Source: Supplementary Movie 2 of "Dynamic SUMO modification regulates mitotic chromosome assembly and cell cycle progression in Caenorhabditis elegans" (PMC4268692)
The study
The authors use the first division of the C. elegans embryo to study SUMO, a small protein that is attached to and removed from other proteins. They film fluorescent SUMO and chromatin markers, and deplete enzymes of the SUMO pathway by RNAi.

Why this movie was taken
It is part of the basic description of where SUMO is found in living embryos. No RNAi is named in the caption, so the embryo is presumably an untreated control. The same embryo appears in two panels. Left: mCherry-SUMO, the worm SUMO (SMO-1) in its processed form ending in GG, able to be conjugated, expressed from the germline and embryo promoter pie-1. Right: GFP-H2B, a histone marking chromatin. Both are shown in grey; the lower half of the frame is empty. Widefield DeltaVision microscope, 60x objective, one image every 10 s (118 frames, so about 19.5 min if every frame is one time point). No clock or scale bar is visible.

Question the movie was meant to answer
Where is SUMO in the embryo relative to chromatin, and does its distribution change during the first embryonic cell cycle?

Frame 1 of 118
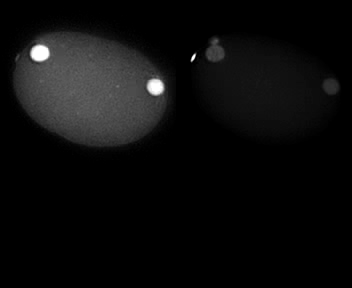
This is a one-cell C. elegans zygote shortly after meiosis, with the maternal and paternal genomes still in separate pronuclei. In the first cell cycle, the pronuclei replicate their DNA, migrate together and condense their chromosomes, which a mitotic spindle then segregates. SUMO is attached to target proteins through an E1, the E2 UBC-9 and often an E3 such as GEI-17, and is removed by proteases such as ULP-1, so its location can shift within minutes. Comparing mCherry-SUMO with GFP-H2B asks whether SUMO follows chromatin through these changes, although the tag cannot distinguish free from conjugated SUMO.

The embryo is in interphase before pronuclear migration. The oocyte pronucleus lies beside the polar bodies, marking the anterior; the compact, H2B-bright body outside is probably the first and the fainter one touching the pronucleus the second. The sperm pronucleus sits at the opposite, posterior end. H2B fills both fairly evenly, so the chromatin is largely decondensed. SUMO is strongly concentrated in both pronuclei, with a weaker, diffuse cytoplasmic pool and a few faint puncta of unknown identity. This similarity suggests that both pronuclei have already imported or retained SUMO, whichever parent supplied the chromatin. The outer polar body, despite its dense chromatin, shows little SUMO, so chromatin alone does not ensure enrichment.

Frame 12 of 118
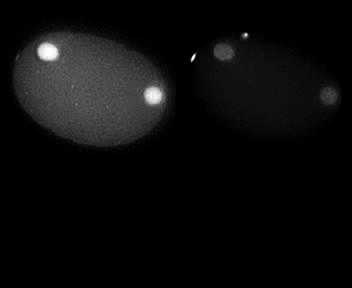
The zygote is still in interphase, and its pronuclei have at most begun the slow phase of their approach. Over roughly two minutes the oocyte pronucleus creeps about 2.5 µm inward from the anterior end, mostly in the first minute, while the sperm pronucleus wavers by about 3 µm along the posterior cortex. Cortical and cytoplasmic flows probably contribute. In other work a slow migration precedes a fast one (PMC5838244), which dynein drives along microtubules from the sperm-derived centrosomes.

SUMO remains strongly nuclear in both pronuclei and diffuse in the cytoplasm. Its temporary weakening is mostly loss of focus, since the outer polar body blurs too. Both pronuclei may be enlarging slightly, as continued nuclear import would produce, and H2B looks a little more mottled, but this does not establish condensation.

The second polar body slides roughly 10 µm along the embryo surface, away from the oocyte pronucleus. Its faintness earlier was probably defocus: it is now compact and H2B-bright, yet shows little SUMO, strengthening the point that dense chromatin alone does not concentrate SUMO.

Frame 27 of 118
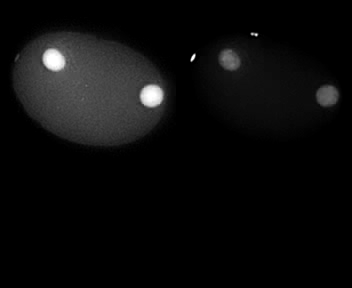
Both pronuclei are growing, as expected of interphase nuclei that import protein and expand their envelopes while chromatin decondenses and DNA replicates. Over about 2.5 minutes the sperm pronucleus widens by roughly a quarter, which would nearly double its volume if it is spherical; the oocyte pronucleus grows less clearly because it passes through blur. SUMO stays strongly concentrated in both despite this expansion, so net import or retention probably keeps pace. Sharper focus exaggerates the final brightening, so a rise in concentration is unproven.

The oocyte pronucleus keeps drifting inward, by about 3 µm and no faster than before, while the sperm pronucleus stays near the posterior cortex. This slow, one-sided approach could reflect cytoplasmic flow or early microtubule capture. Shallow, changing indentations of the embryo surface suggest a contractile actomyosin cortex.

H2B remains finely mottled, without distinct chromosomes. The second polar body's chromatin resolves into two dense spots, still without detectable SUMO.

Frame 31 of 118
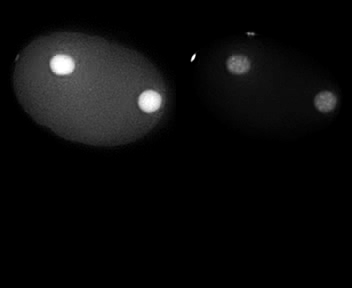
The oocyte pronucleus now begins directed migration toward the sperm pronucleus. It is almost stationary for the first 10-20 s, then travels about 3-4 µm in 20-30 s, assuming a typical 50 µm embryo. That is clearly faster than its earlier drift. In other work, dynein drives this movement along microtubules from the sperm-derived centrosomes, so microtubule capture is likely here, though neither is labelled. The sperm pronucleus shifts only about 2 µm, mainly along the posterior cortex and slightly inward. The oocyte pronucleus also changes from a tilted oval to a flatter one, so it is turning or being deformed, perhaps by uneven pulling.

H2B becomes more granular in both pronuclei at once, which suggests that chromosome condensation is starting in the shared cytoplasm; sharper focus could contribute. SUMO still fills both nuclei without following those granules, although its near-saturated display could hide fine structure. There is no sign of nuclear leakage, consistent with intact envelopes.

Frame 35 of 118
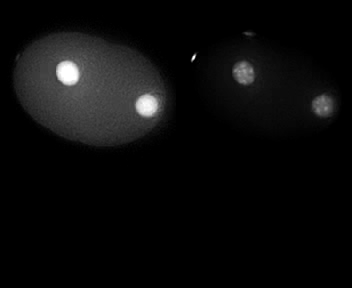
The oocyte pronucleus keeps migrating, but in steps: it barely advances for about 20 s while reorienting, then moves roughly 3 µm in the next 20 s, again assuming a 50 µm embryo. Its long axis swings from flat to steeply tilted before this advance, consistent with rotation or changing, off-centre pulls as microtubule contacts form and are lost, though microtubules are unlabelled. The pronucleus moves posteriorly but also obliquely toward the embryo's interior, while the sperm pronucleus creeps about 1.5 µm along and slightly off the posterior cortex. Together they close the gap by nearly 3 µm, mostly through oocyte pronuclear movement.

H2B now forms brighter, more separate granules in both pronuclei, strengthening the case for early condensation, although individual chromosomes are not resolved. SUMO still fills both pronuclei with sharp boundaries and no visible leakage, so migration and early condensation proceed without detectable SUMO redistribution; the saturated display could still hide SUMO on chromatin.

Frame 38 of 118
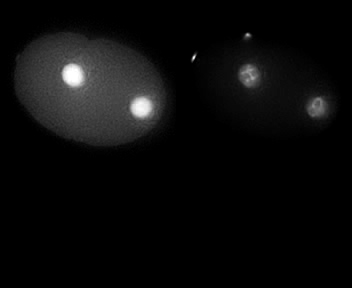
Chromosome condensation now becomes visible in both pronuclei, supporting entry into prophase before they meet. Over 30 s, the H2B granules give way to short threads: crossing strands in the oocyte pronucleus and a loop in the sperm pronucleus. Their similar timing fits shared cytoplasmic cell-cycle control, probably rising CDK-1 activity, although focus also affects how well threads resolve.

Both pronuclei now contribute about equally to the approach. Each travels nearly 2 µm, closing the gap by about 3 µm on the assumed 50 µm embryo, with the sperm pronucleus clearly leaving the posterior cortex. Microtubules from its centrosomes probably both draw in the oocyte pronucleus and help move the sperm pronucleus inward. The sharper notch on one side of the embryo fits a pseudocleavage furrow, a transient cortical contraction.

SUMO still fills both pronuclei without outlining the threads, so condensation has not visibly redistributed it; near-saturation could hide chromosomal SUMO. The lack of obvious leakage suggests that the envelopes still retain their contents.

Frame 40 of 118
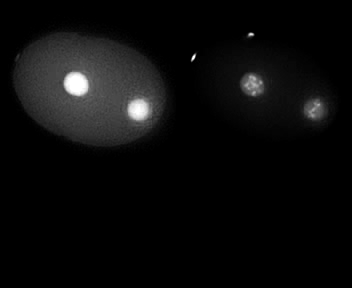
The pronuclei keep converging, and the oocyte pronucleus again does more of the travelling. It covers nearly 3 µm in 20 s, against a little over 1 µm for the sperm pronucleus, closing the gap by about 2.5 µm on the assumed 50 µm embryo. Its path is oblique, carrying it toward the embryo's midline as well as toward its partner. This fits pulling along several astral microtubules rather than along one straight track, though a cytoplasmic flow could contribute.

The cortical notch fades within 10 s and stays gone, suggesting that the pseudocleavage furrow is relaxing as cortical actomyosin loses contractility; a focus shift may exaggerate the speed.

H2B resolves into brighter, stubbier segments and spots in the oocyte pronucleus and a short diagonal thread in the sperm pronucleus. This supports continuing condensation, but turning nuclei would also change which threads appear lengthwise or end-on. SUMO remains sharply nuclear in both, with no visible leakage or chromosome-like pattern, so prophase advances without detectable redistribution.

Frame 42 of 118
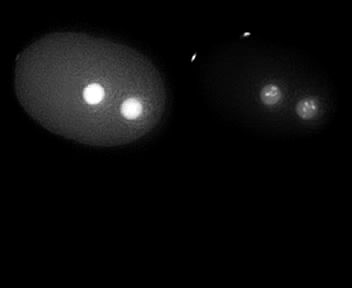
The oocyte pronucleus accelerates sharply as it nears the sperm pronucleus. On the assumed 50 µm embryo, it covers about 1.5 µm in the first 10 s and nearly 5 µm in the next 10, roughly 0.5 µm/s. The sperm pronucleus advances only about 2 µm in total, so centre-to-centre distance falls from about 21 to 13 µm. In other work, late acceleration is typical of dynein-driven migration; here, the oocyte pronucleus has probably entered the dense part of the sperm asters, where more motors can engage.

The oocyte pronucleus also looks rounder and about a tenth narrower, probably because it has turned or shifted in depth. Real shrinkage would be unexpected in an intact nucleus.

H2B shows thick, bright segments in both pronuclei, clustered on one side of the oocyte pronucleus in this focal plane, consistent with continuing prophase condensation. SUMO remains packed within sharp nuclear boundaries even during this rapid movement. The faint surrounding haze resembles widefield blur, so it is not evidence of leakage.

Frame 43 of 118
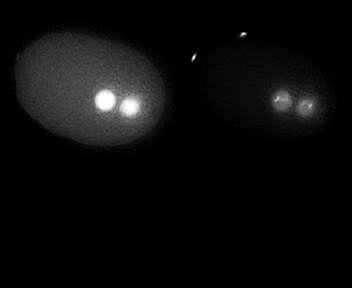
The oocyte pronucleus sustains its fast run and nearly reaches its partner. On the assumed 50 µm embryo it travels about 4 µm in 10 s, while the sperm pronucleus moves only about 0.5 µm in the plane. Their centres close from about 13 to 8 µm, leaving a gap of roughly 1.5 µm between envelopes, so they have not yet visibly met. This keeps the pace of the previous 10 s and fits continued dynein-driven transport into the centre of the sperm asters, though neither is labelled.

The sperm pronucleus blurs in both markers while the oocyte pronucleus and polar bodies stay fairly sharp, so it has probably shifted in depth, perhaps as its centrosomes reposition. That best explains its weaker SUMO edge and surrounding haze; leakage is not needed.

H2B still shows bright condensed segments in both pronuclei, but fewer are in focus, so further condensation cannot be judged. SUMO stays nuclear in both as they approach, without visible chromosome-like pattern.

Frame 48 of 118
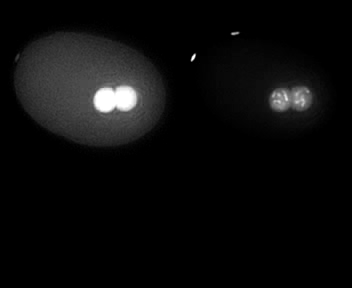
The pronuclei meet but keep their genomes in two compartments. The oocyte pronucleus finishes its run with about 2 µm more movement in 20 s, and its envelope presses against the sperm pronucleus within the next 10 s. Their facing sides flatten, and H2B shows a dark seam between them, so the apparent merging of SUMO is glare from the bright nuclei, not mixing.

After contact, the joined pair reverses and moves nearly 2 µm toward the anterior in 20-30 s, while its axis tilts as the sperm pronucleus swings around. This is probably the start of centration and rotation, which in other work depend on dynein pulling on the astral microtubules, though the centrosomes are unlabelled.

H2B now shows thick, separate segments in both, consistent with advanced prophase, although sharper focus contributes. Both nuclei also look larger within 10 s, too abruptly for growth, supporting a depth effect in their earlier narrowing. SUMO still fills both without visible leakage or chromosome pattern, though saturation limits the latter.

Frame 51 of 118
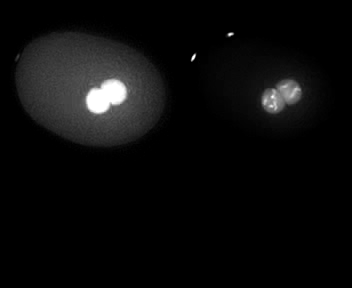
The joined pronuclei centre and rotate together, which prepares the spindle to form along the embryo's long axis. On the assumed 50 µm embryo, the pair moves about 3 µm in 30 s, bringing its midpoint from roughly 9 to 5-6 µm from the embryo's centre. The sperm pronucleus swings around its partner, turning the pair's axis by about 25-30° at a fairly steady pace, away from the long axis. Centrosomes usually lie at the pronuclear junction, on a line perpendicular to this axis, so the turn should bring them toward the long axis. Dynein pulling on astral microtubules probably drives both motions.

The envelopes stay pressed together, and an H2B seam still separates the genomes. The oocyte pronucleus shows thick, bright segments, while the sperm pronucleus's softer strands are probably slightly out of focus rather than less condensed. SUMO remains sharply nuclear without visible leakage, so centration begins before any detectable redistribution, though saturation still hides chromosomal SUMO.

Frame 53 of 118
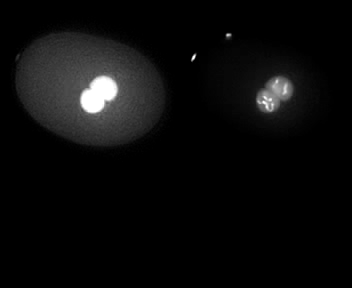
The joined pronuclei are still centring and rotating toward the position in which a spindle could form along the embryo's long axis. On the assumed 50 µm embryo, the pair's midpoint moves about 2.5 µm in 20 s, leaving it 3-4 µm from the centre. The pair's axis turns by about 16° in those 20 s and is now some 65° from the long axis. If the centrosomes sit at the junction as usual, their line is within about 25° of it. The steady pace of centration fits sustained dynein pulling rather than brief jerks.

In the sperm pronucleus, H2B now resolves into thick, rod-like segments, supporting the earlier view that its softness was focus. The oocyte pronucleus's chromosomes look like spots, then bent rods 10 s later, probably because different parts enter focus as the nucleus turns. The seam persists, so the genomes remain separate. SUMO stays sharply nuclear in both, with no visible leakage before envelope breakdown.

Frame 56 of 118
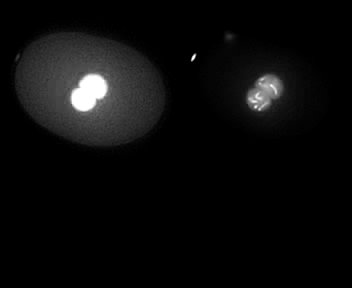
The joined pronuclei reach the centre of the embryo, so centration is nearly complete while both envelopes still look intact. On the assumed 50 µm embryo, the pair moves about 3 µm toward the anterior in 30 s, which brings its midpoint to within about 1 µm of the centre along the long axis.

Rotation, by contrast, becomes unsteady. The pair's axis pauses for 10 s, turns about 10° in the next 10 s to roughly 75° from the long axis, then swings back by about 8°. Both markers show this reversal, but it lasts only one time point here. Dynein forces on the two asters probably fluctuate as the centrosomes settle near the long axis, although a tilt in depth could contribute.

H2B shows thick, bent rods in both nuclei, against a nucleoplasmic pool that still ends at the nuclear edge, and a fainter seam separates the genomes. SUMO also stays sharply confined, so late prophase has not yet released it; saturation still hides any chromosomal fraction.

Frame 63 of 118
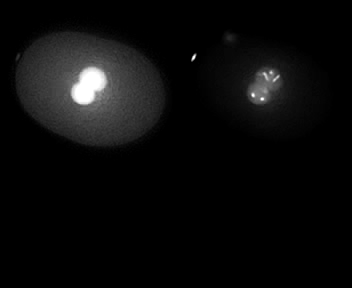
The nuclear envelopes probably start to become permeable, marking the approach to prometaphase. In the last 10-20 s, SUMO dims at the margins of both pronuclei, most clearly in the larger one, although the cytoplasm is not yet measurably brighter. The H2B nucleoplasmic haze, which declines slowly through late prophase as histone concentrates on the condensing chromosomes, now drops faster, again first in the larger pronucleus. Loss of both markers' diffuse nuclear pools fits nuclear pores opening and letting soluble protein escape, although SUMO removal or a focus shift could contribute. The outer polar body stays sharp, which argues against focus alone. The nuclear outlines persist, so this is early leakage, not full dispersal. SUMO's margins may emerge from saturation first simply because the nuclei are thinner there.

H2B now marks short, distinct rods and compact spots, consistent with late condensation and chromosomes turning end-on. SUMO shows no matching pattern, but the still-saturated interior could hide it. Centration is essentially complete: the pair only drifts about 2 µm sideways, with its axis held about 75° from the long axis.

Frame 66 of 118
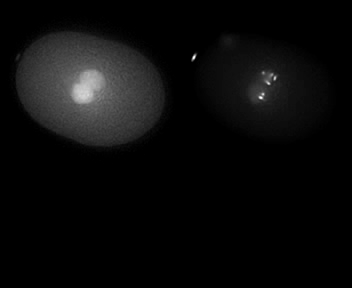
The nuclear envelopes become permeable and the soluble SUMO pool disperses into the cytoplasm, confirming the leakage suspected in the previous note. Over 30 s, SUMO falls out of saturation in both pronuclei while the cytoplasm brightens. The larger pronucleus empties roughly 10 s ahead of its partner, and its H2B haze also fades first. Two unrelated proteins leaving in the same order favours pores or membrane opening over SUMO removal alone. The outlines persist, and SUMO remains above cytoplasmic level, so escape is incomplete; in other work, C. elegans envelope remnants surround the spindle well into mitosis.

As saturation lifts, SUMO shows faint spots that roughly coincide with H2B-bright chromosomes: one in the larger pronucleus early on, then one in the smaller. This is the first hint of a chromosome-associated fraction, but it is too weak to be certain.

H2B's compact segments draw closer together in the smaller pronucleus, probably as spindle microtubules begin capturing chromosomes, though rotation or focus could contribute.

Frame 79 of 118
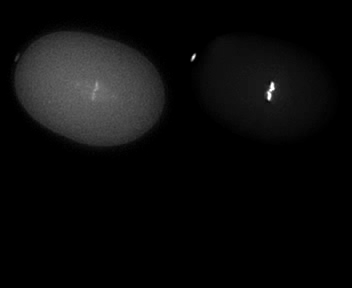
The zygote has assembled a metaphase plate, and SUMO now marks its chromosomes. Over 130 s the two H2B clusters are gathered toward a shared plane and by the end form a compact bar about 6-7 µm long, roughly across the embryo's long axis, probably through kinetochore-microtubule capture. A kink between its two blocks suggests that the parental genomes remain partly side by side.

SUMO shows two phases. Its nuclear pool disperses mostly within 40 s, leaving a weak two-lobed haze that may reflect envelope remnants. Strands matching H2B emerge about 50 s later and sharpen into a thin line along the plate. Chromosomes were already H2B-bright while SUMO there was barely visible, so this probably reflects recruitment or new conjugation, although edge-on alignment also concentrates the signal. The line stays far weaker than the earlier nuclear pool, and the equally dense outer polar body stays SUMO-poor.

Faint SUMO spots flank the plate by about 6-7 µm, perhaps at spindle poles, but this is tentative.

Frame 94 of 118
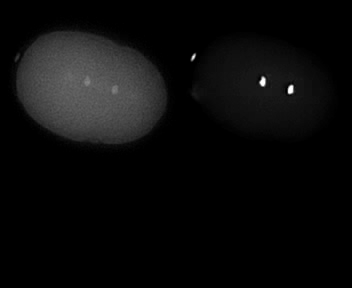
The zygote segregates its chromosomes, and SUMO fades from them as they part. Within about 50 s the kinked plate becomes one straight bar, and SUMO there reaches its strongest mitotic signal so far just before separation. The plate swings along the long axis, about 2 µm posteriorly, back, then about 3 µm posteriorly again, so its net posterior shift fits stronger cortical pulling on the posterior aster combined with spindle oscillation. H2B then splits into two sets about 5 µm apart within 30 s, reaching roughly 9 µm by the end at a slower pace. Their changing tilt suggests spindle rocking.

SUMO still outlines both sets when they first part, at about half the plate's level, which the split alone could explain. It keeps falling to about a fifth over the next minute while H2B stays bright, which probably reflects deconjugation or release. In the last 20-30 s, SUMO rises again in rounded patches over the compacted chromatin, possibly the first nuclear re-accumulation as envelopes reform. No clear midzone SUMO appears.

Two faint SUMO spots or hazes outside the chromosomes move apart from about 12 to 21 µm, much like γ-tubulin-marked centrosomes in a wild-type embryo of the same study, so a pole-associated pool is likely.

Shallow cortical indentations now lie near the plane between the chromosome sets, probably the onset of cytokinesis.

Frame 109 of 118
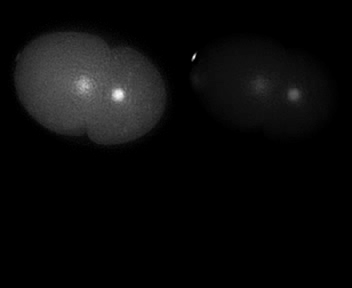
The daughter nuclei rebuild and rapidly reclaim SUMO, confirming the re-accumulation suspected earlier. SUMO over both chromatin sets climbs from faint to clearly bright within about 50-70 s, while H2B there dims and spreads. These opposite changes rule out focus as the main cause and point to SUMO import through reforming envelopes while chromatin decondenses, though conjugation to chromatin could also retain it. At first SUMO matches the compact, elongated chromatin, then both markers round up together. The posterior nucleus grows to about 4 µm, as expected of import-driven expansion. The anterior one blurs in both markers during the last 50-60 s, so its apparent size and dimming reflect a depth shift.

Cytokinesis proceeds as cortical actomyosin, unlabelled here, probably contracts. The furrow deepens on one side first, and the opposite side follows clearly in the last minute; ingression is still incomplete in the visible outline. Its posterior offset foreshadows a larger anterior AB cell and smaller posterior P1. The nuclei separate slowly, to about 11 µm.

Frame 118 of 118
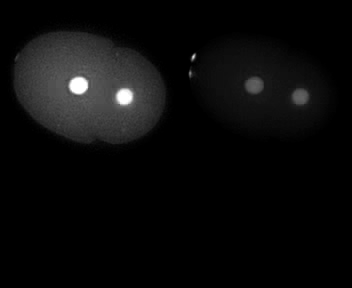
The embryo restores the interphase pattern it started with: two round nuclei, packed with SUMO, around decondensed chromatin. Over 90 s the posterior nucleus widens by about a third, from about 4 to 5.2-5.6 µm, which would more than double its volume if spherical, while SUMO rises into saturation. Growth with rising SUMO points to net import or retention outpacing dilution. H2B becomes smooth and even, consistent with decondensation. The anterior nucleus seems to brighten abruptly, but it and the second polar body come into focus together, so its filling was probably gradual and hidden. In focus it is just under 6 µm wide, marginally larger than its sister, as expected if AB's larger cytoplasm supplies more nuclear material.

The nuclei move apart to about 15 µm. The furrow notches become shallower, probably because the daughters press together inside the eggshell; without a membrane marker, completed cytokinesis is unproven.

Across the cycle, SUMO is nuclear in interphase, disperses at envelope permeabilization, marks metaphase chromosomes, fades in anaphase and returns to daughter nuclei.

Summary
The zygote used SUMO's movement between nucleus, cytoplasm and chromosomes as it completed its first division. From 0 to about 5 min, SUMO filled both pronuclei, which grew while their chromatin stayed decondensed. The oocyte pronucleus drifted slowly inward, then migrated toward the sperm pronucleus, probably pulled by dynein along astral microtubules, while chromosomes condensed in both (threads by 6:10). The pronuclei met at about 7:30, then centred and rotated together until about 9-10 min, still SUMO-filled. From about 10:10, both pronuclei lost diffuse SUMO and H2B, which indicates envelope permeabilization. SUMO strands appeared on the chromosomes at about 12:20 and were strongest on the straight plate near 13:50. The chromosomes began to part at about 14:00, still carrying SUMO, which faded over the next minute while H2B stayed bright. SUMO began to rise again over both sets at about 15:10-15:30 and filled the daughter nuclei as chromatin decondensed, during furrow ingression. By 19:30 two round, SUMO-rich nuclei lay on either side of the furrow, although completed cytokinesis is unproven.

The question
SUMO's distribution changes strongly, and the movie answers this clearly at low resolution. SUMO is nuclear but does not visibly follow chromatin texture in interphase and prophase (frames 1-56). It disperses at envelope permeabilization (63-70), marks metaphase chromosomes (about 75-84), fades from separating chromosomes (about 85-91) and returns to daughter nuclei (from about 92). SUMO therefore overlaps chromatin without simply following its density. A weaker pool probably sits at the spindle poles: two faint spots move apart from about 12 to 21 µm (frames 78-94), like γ-tubulin-marked centrosomes in the study's wild-type embryo. This fits ULP-1 reported at poles and kinetochores in one-cell embryos (PMC6138424).

The molecular answer is partial. Saturation could hide chromosomal SUMO before frame 66, and the tag cannot separate free from conjugated SUMO. The study's ubc-9(RNAi) embryo (Movie 3) helps: its pronuclei still fill with SUMO, but no SUMO rises above background on the metaphase plate. The plate signal therefore probably needs conjugation, whereas much of the nuclear pool may not. Which protease removes SUMO in anaphase is not shown here. Widefield blur also prevents placing SUMO within the plate, and one embryo per condition shows no variability.

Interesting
1. The larger pronucleus, probably the sperm-derived one, lost SUMO and H2B haze about 10 s before its partner (frames 63-66). The parental envelopes may break down asynchronously, perhaps because of nuclear size or nearby centrosomes, where pore disassembly starts in other work (PMC10355831). Confidence is moderate, since focus could contribute. Test: confocal imaging of nucleoporins and a soluble nuclear reporter in many embryos.

2. Both polar bodies stayed SUMO-poor despite dense chromatin. They may lack nuclear import, hold little tagged protein, or lack active SUMO conjugation; the last alone is less likely, because pronuclei fill with SUMO even after UBC-9 depletion. The observation is fairly secure, the cause unknown. Test: stain endogenous SMO-1, UBC-9 and GEI-17, alongside another pie-1-driven protein.

3. The second polar body moved roughly 10 µm along the embryo away from the anterior by frame 12 and a few micrometres more by frame 28, then came back toward the anterior (frames 43-52), left focus, and lay beside the first by the end. Embryo rolling inside the eggshell or loose attachment could carry it; cortical flow, which usually runs toward the anterior at this stage, would not explain the outward leg. The displacement is clear, the cause a guess. Test: film it with membrane and NMY-2 markers in 3D, with and without myosin depletion.

